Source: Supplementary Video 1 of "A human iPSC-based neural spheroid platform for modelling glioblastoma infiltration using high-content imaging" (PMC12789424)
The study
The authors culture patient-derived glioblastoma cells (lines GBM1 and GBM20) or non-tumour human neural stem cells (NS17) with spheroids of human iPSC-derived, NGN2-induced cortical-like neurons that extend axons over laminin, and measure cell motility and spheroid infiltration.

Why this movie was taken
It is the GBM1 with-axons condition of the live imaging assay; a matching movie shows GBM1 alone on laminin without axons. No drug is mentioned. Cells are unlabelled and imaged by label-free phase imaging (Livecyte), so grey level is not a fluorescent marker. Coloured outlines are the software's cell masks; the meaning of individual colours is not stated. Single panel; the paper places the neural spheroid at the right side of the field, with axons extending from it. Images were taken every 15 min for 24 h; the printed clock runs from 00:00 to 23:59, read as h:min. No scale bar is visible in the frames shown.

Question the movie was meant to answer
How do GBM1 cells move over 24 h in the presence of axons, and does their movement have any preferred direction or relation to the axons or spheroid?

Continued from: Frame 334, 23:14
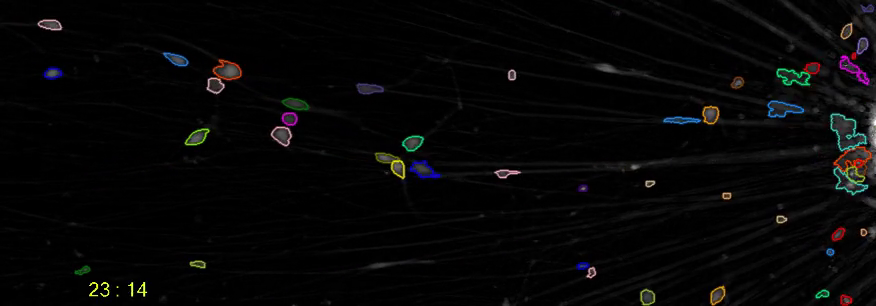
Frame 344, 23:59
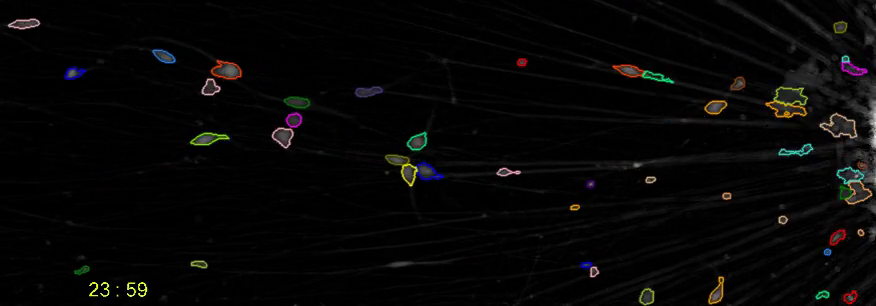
The GBM1-like cells end the day still choosing opposite directions on the same axon axis. The oblique-strand cell grows a thin spheroid-facing process from 23:29, and its body follows by 23:59, probably front protrusion before actomyosin traction. The far-edge newcomer also sharpens and moves inward, and two cells close up behind the nearly stationary inner-end cell. The outermost cell, however, lengthens and keeps running outward, one spindle creeps outward and several cells barely move.

The second broad cell drifts across the fan and re-elongates obliquely, weakening mitosis further as the reason for its halt. The lower spindle that reversed earlier and the cell that entered obliquely both advance inward along axons. At the spheroid, a faint broad sheet persists without clear net advance.

Over 24 hours, axons appear to guide the axis more reliably than direction. An inward bias is plausible, but several small objects riding on the axons have also shifted toward the spheroid since the start while objects off the axons have not. Part of the bias may therefore be passive carriage by an axon mesh under tension rather than attraction.

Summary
Neurons in the spheroid lay down fanned, roughly parallel axons over laminin, and presumed GBM1 cells crawl among them, probably by extending an adhesive front, contracting actomyosin and releasing the rear. At 00:00 these cells form a loose distal group. By 01:59 they are moving both ways along the axons. Inward movement becomes commoner by 06:14 and most uniform around 11:29, but reversals return by 13:29 and persist to 23:59. The innermost cells of the group end the day closer to the spheroid, still well short of it. The axon mesh also moves: several small axon-borne objects slide toward the spheroid while objects off the axons barely shift.

Four probable divisions (about 04:44, 07:44, 07:59 and 17:59) interrupt migration. The first daughters repolarize and separate within about an hour, whereas the last stay touching for at least three hours. A large unidentified cell spans several axons, hinges and bows between anchors, retracts its upper arm to the axon bundle from about 15:00, leaves the bundle after 18:14 and withdraws almost entirely past the lower edge by 22:14. Margins at the spheroid fluctuate without clear net advance.

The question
This movie answers the question partly. Hour by hour, tracked distal cells move about three times as far along the axon axis as across it. In the matching axon-free movie GBM1 cells cover a similar distance per hour, but equally along both axes. Axons therefore set an axis rather than a higher speed, although some cells cross axons or follow oblique strands. Few cells were tracked.

Direction is less certain. The distal group has a net inward drift that the axon-free cells lack, yet at 23:59 one cell is running outward while others move inward. Some axon-borne objects slide inward at up to about three quarters of the cells' mean inward rate, so part of the drift may be passive carriage. In olfactory explants, a contracting explant can pull on its axons [PMC5478281]; the cause here is unknown. Attraction to the spheroid is not shown.

One cell, a probable daughter of the 07:59 division, travels along the axons to the spheroid margin by about 20:59. Its identity is uncertain and overlap hides what follows, so infiltration is not resolved.

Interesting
Sister cells polarize differently. The first daughters move unequally, and a later pair travels in opposite directions by 14:29; the outward-moving sister then reverses after about 21:14. Direction may be chosen anew after division rather than set by a shared cue. Confidence is moderate, since there are few pairs and one sister was briefly hidden. Nuclear-labelled lineage tracking across many divisions, with polarity reporters, would test it.

The large cell may act as a temporary bridge across axons. A smaller cell climbs its arm from 13:29 to about 15:00, then realigns with axons by 16:59. Contact is well supported; guidance is a guess. Lineage labels would identify both cells, and laser-cutting the arm would test dependence and tension.

Axon-aligned cells stall, reverse or run either way. Two spindles travel in opposite directions at similar speeds around 18:59, so front–rear polarity may be internal and unstable. Confidence is fairly high for the behaviour, low for its cause. Measuring each cell against marks on its own axon would separate crawling from carriage, and aligned inert fibres, with and without spheroid-conditioned medium, would separate topography from secreted cues.

